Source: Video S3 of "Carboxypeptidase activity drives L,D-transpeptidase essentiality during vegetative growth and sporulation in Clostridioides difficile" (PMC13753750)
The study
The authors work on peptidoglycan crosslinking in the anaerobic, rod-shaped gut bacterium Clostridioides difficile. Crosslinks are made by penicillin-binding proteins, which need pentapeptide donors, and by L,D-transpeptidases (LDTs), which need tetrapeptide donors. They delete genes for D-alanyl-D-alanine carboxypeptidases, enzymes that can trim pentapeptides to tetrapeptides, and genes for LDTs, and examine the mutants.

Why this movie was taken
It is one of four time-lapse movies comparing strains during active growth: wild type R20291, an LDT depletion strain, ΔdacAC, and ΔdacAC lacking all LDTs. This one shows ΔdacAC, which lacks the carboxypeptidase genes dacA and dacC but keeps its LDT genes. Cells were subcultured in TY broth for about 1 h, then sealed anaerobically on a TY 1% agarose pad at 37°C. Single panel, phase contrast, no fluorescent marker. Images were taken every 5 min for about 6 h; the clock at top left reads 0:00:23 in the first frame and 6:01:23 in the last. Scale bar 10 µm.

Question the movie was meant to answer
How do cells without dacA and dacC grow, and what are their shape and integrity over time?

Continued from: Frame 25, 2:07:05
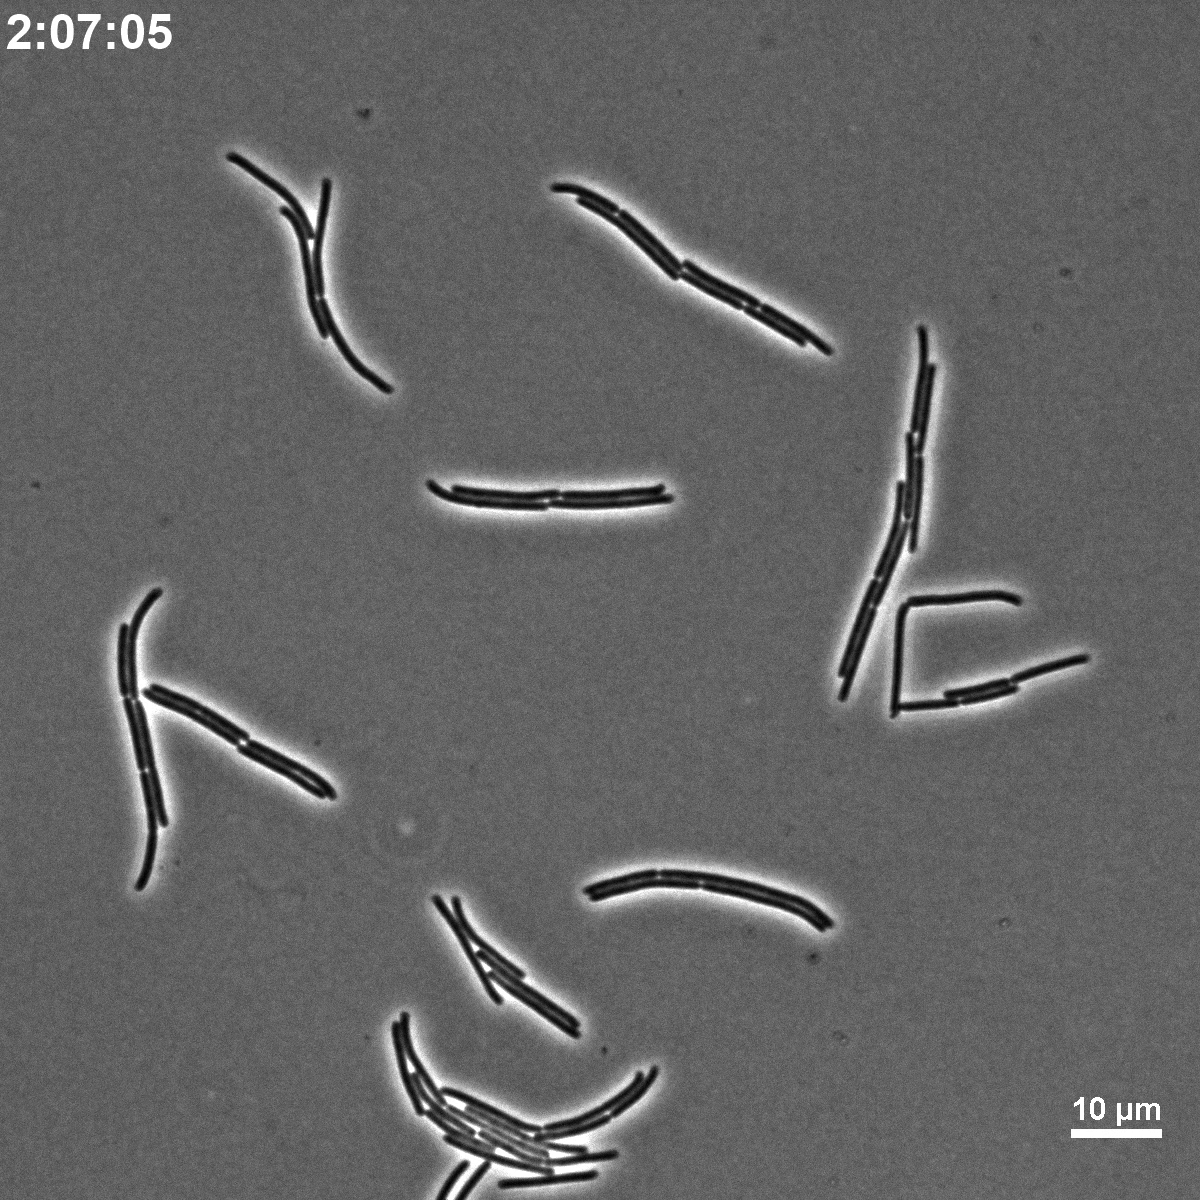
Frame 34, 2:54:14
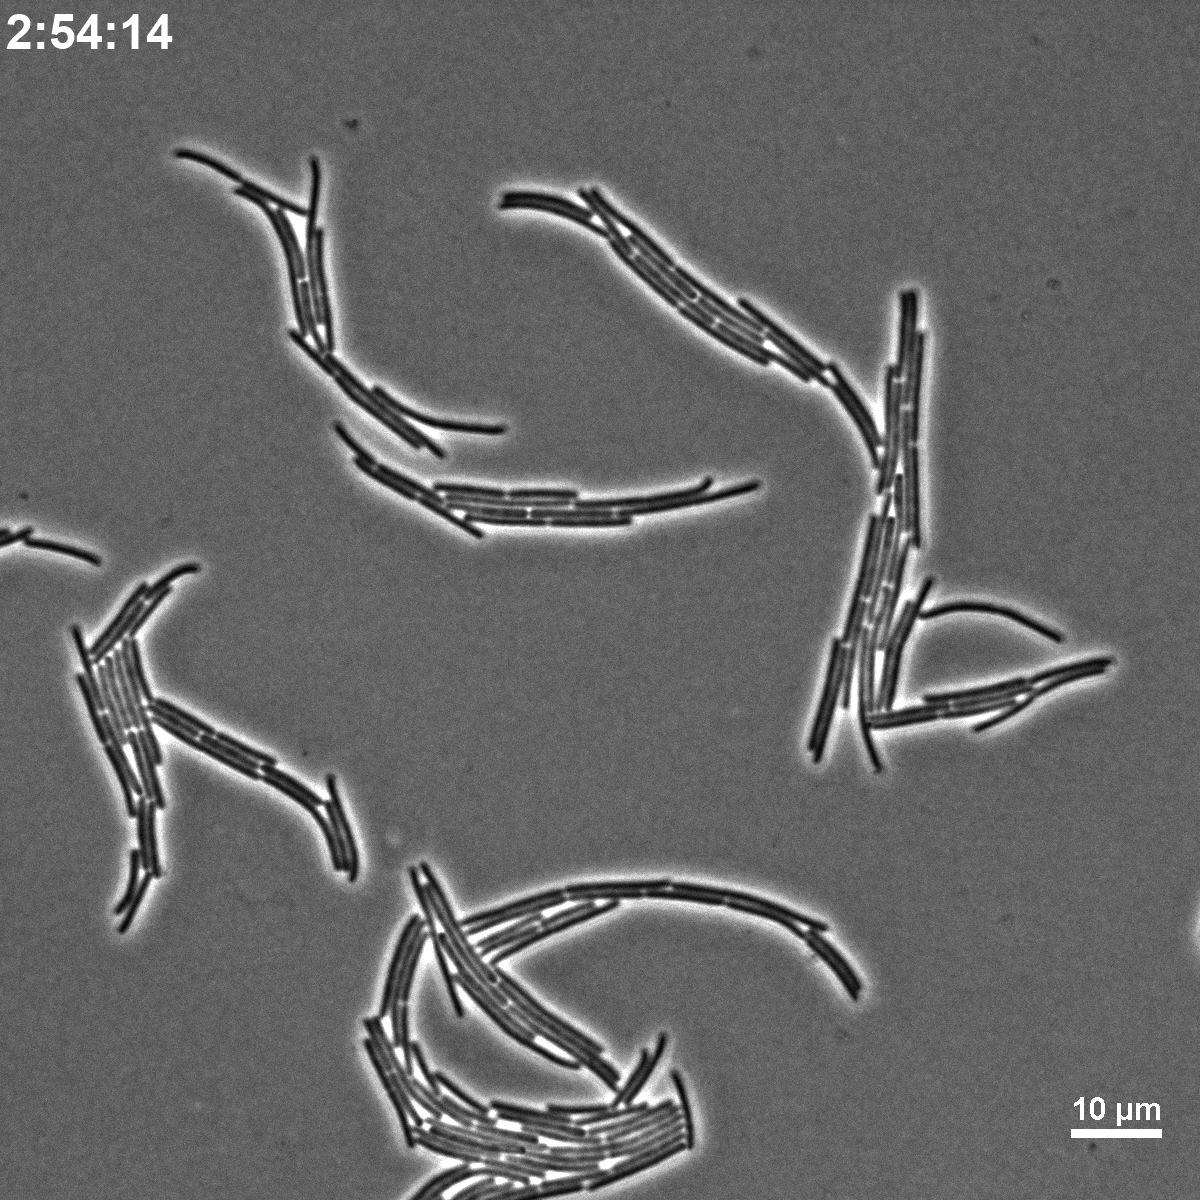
The mutant is turning separate lineages into small colonies of aligned ranks, with no sign that growth is slowing. In 47 minutes the central family goes from four cells to about thirteen and gains roughly 2.4-fold in total length, a doubling time just under 40 minutes. Cell number has risen faster than length, so its cells are shorter on average, from about 12–13 µm to about 9–10 µm. Its inner sisters slip past each other at about 2:17, and growth then lengthens the overlap into parallel files. Cells in those files are regularly divided by bright gaps, so septum building and hydrolase-driven separation still keep pace with elongation. The arched family stays largely end to end for longer.

The right-angled cell has resolved: one arm's pole slid past the joint by 2:12 and its partner is now a smoothly curved rod, so the corner was a septum, not a lasting kink in the wall.

Growing families now collide. Two on the left meet at about 2:10, the arched family's end touches its neighbour by about 2:34, and the upper family reaches the column at about 2:39 and bows rather than breaking, so the wall probably tolerates considerable bending load. Width stays even, with no bulging or lysis visible.

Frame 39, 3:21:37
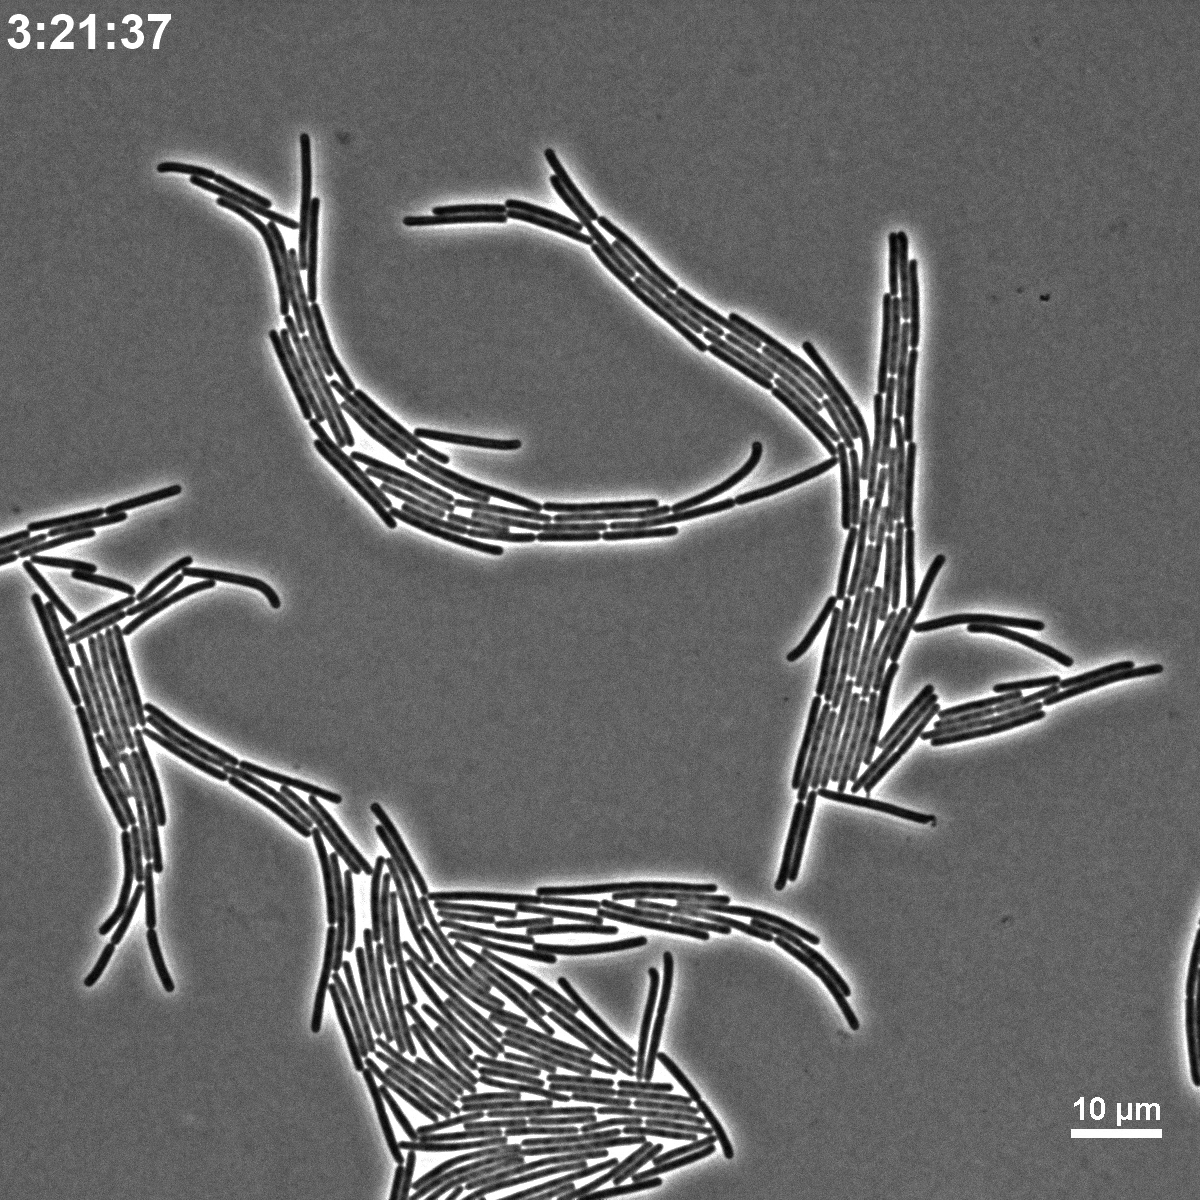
The mutant keeps growing and dividing at much the same pace, but the families now interlock into larger colonies. A lone curved cell beside the right-hand column divides by about 3:04, and its sisters overlap by 3:21; their combined length rises from about 16 to 25 µm in 27 minutes, a doubling time of roughly 43 minutes.

The arched family, end to end until now, folds into ranks. Its sisters begin slipping past each other by 2:59, and three to four files overlap by 3:21 while its far end barely advances. Growth therefore goes into overlap, probably because pushing a long chain across agarose meets more drag than sliding past a sister. Meanwhile the lower colony fills the gap it had enclosed, the upper-left families join by about 3:04, and a cell at the column's foot swings outward.

A few free poles curl into hooks, probably from uneven drag. Widths stay even and no lysis is visible; the darker, crisper cells at 3:21 reflect refocusing.

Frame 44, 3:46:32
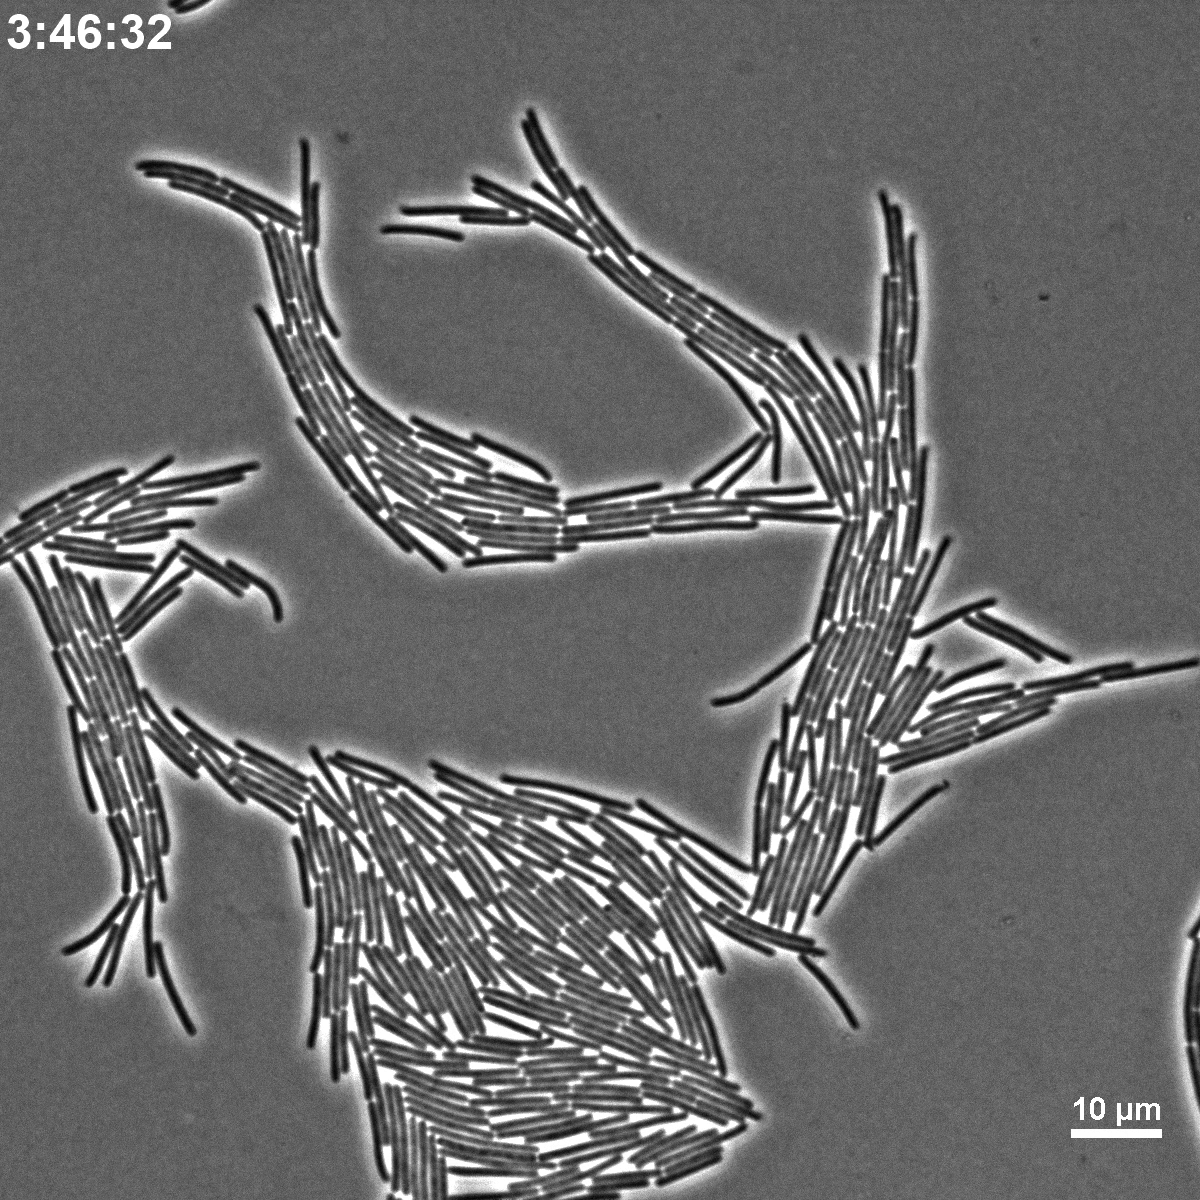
The mutant keeps growing, and its families are now merging into one connected network. A free cell on the column's flank lengthens from about 8 to 12 µm in 25 minutes, a doubling time near 40 minutes, so crowding has not visibly slowed growth.

The arched family, its base merged with the lower colony, now serves as that colony's arm, and the column's foot reaches it at about 3:26. With its path blocked, the foot thickens from two files to several by 3:41 as cells slide alongside one another. The arm is absorbed from behind: the lower colony swells into the wedge between them, largely filling it by 3:46. The joined upper-left and central families form a second arch, the arched family from here on; its far end is against the column, and it likewise thickens at its bend. Resistance to lengthening probably diverts growth into sideways packing.

The hooked cell at this arch's end meets the upper family, divides, and folds sharply at what is probably the new joint. Even in these jams, rods keep an even width and divide; I see no bulging or lysis.

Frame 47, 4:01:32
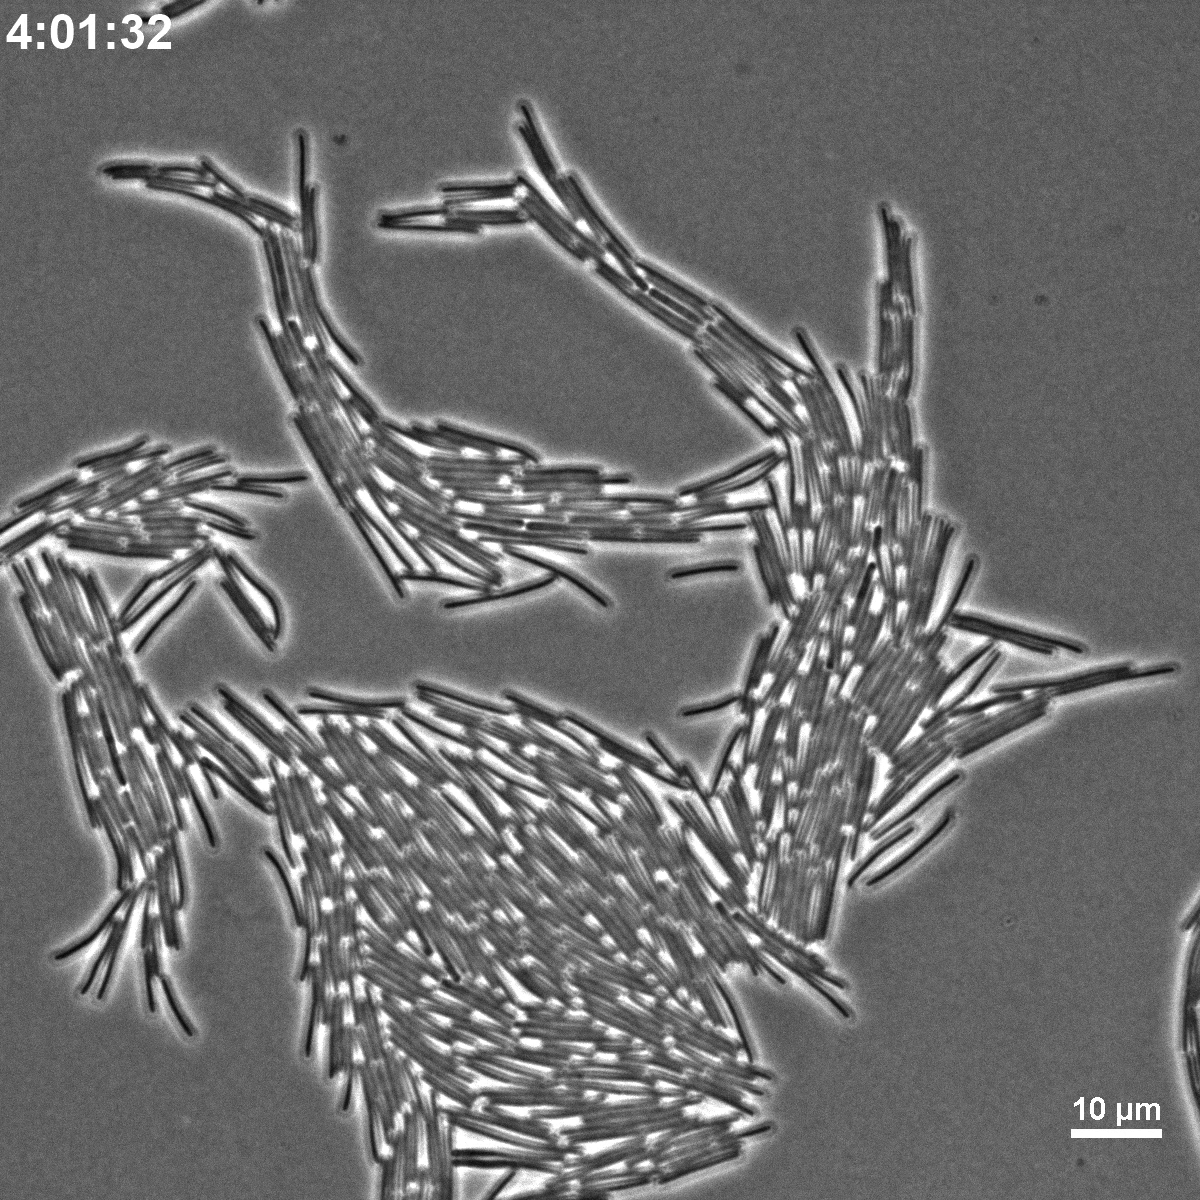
The mutant continues to grow and divide, and more of the growth inside the merged network now goes into packing. The arched family's arm, pressed end-on into the column, gives way at about 3:51: its leading cells fold down against the column's flank, and the arm behind shortens and thickens from about four files to six or more. The folding probably occurs at joints between sisters under compression. The column bulges and kinks there, and its free upper tip draws back slightly, while the lower colony's upper edge advances several micrometres.

Division still ends in full separation. The 12 µm flank cell divides by 3:51, freeing a daughter of about 6 µm that reaches roughly 7 µm by 4:01; a rod shed by the arm also divides. Neither daughter has visibly slowed, though the measurements are rough.

Interior cells turn greyer while edge cells stay dark. Focus drift and overlapping halos, perhaps with some cells lifting, explain this better than lysis, since their rod outlines persist without ghosts or bulges.

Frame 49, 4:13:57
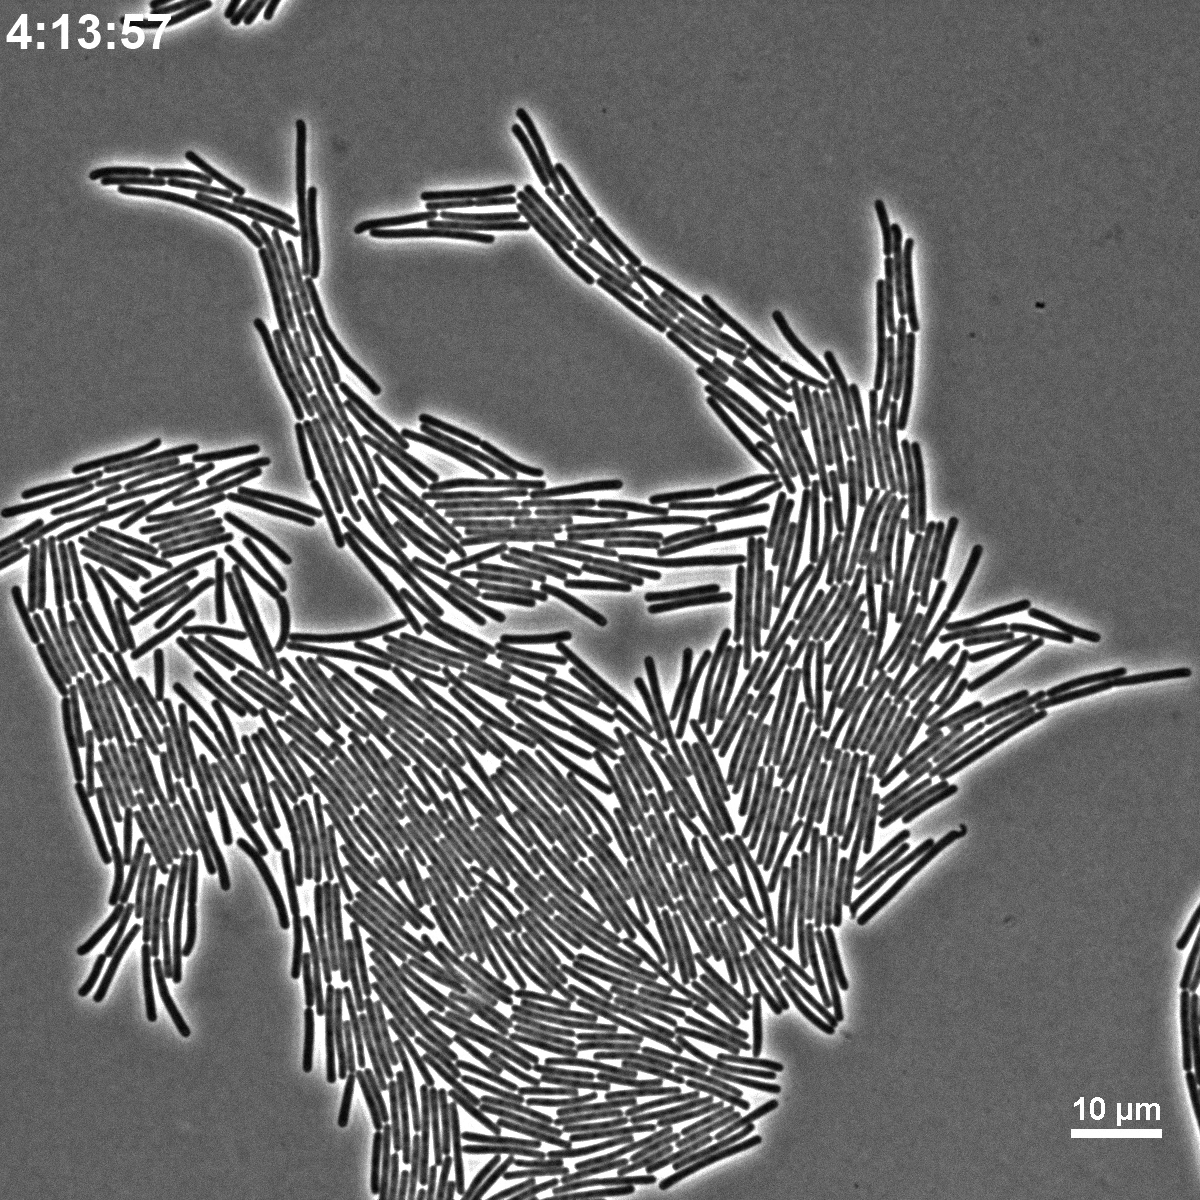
The mutant's separate families are sealing into one continuous sheet, and even the crowded interior cells remain intact. The lower colony's upper edge advances roughly 5–7 µm and meets the base of the arched family, splitting the open space between them into two pockets. On the left, its thin bridge to the neighbouring family broadens as rods fill in, and the hooked cell's group now touches its edge. This continued expansion argues against crowding having stopped growth.

Sharper focus resolves the earlier uncertainty: interior greying was mainly optical, and widespread lifting now looks unlikely. The cells lie mostly in a single layer, as phase-dark rods of even width separated by clear gaps at their poles. Many are about 5–8 µm long, so division has kept pace with elongation without DacA and DacC. One small hazy patch in the lower colony could be an overlying cell or an early loss of integrity; I see no clear ghost or bulge.

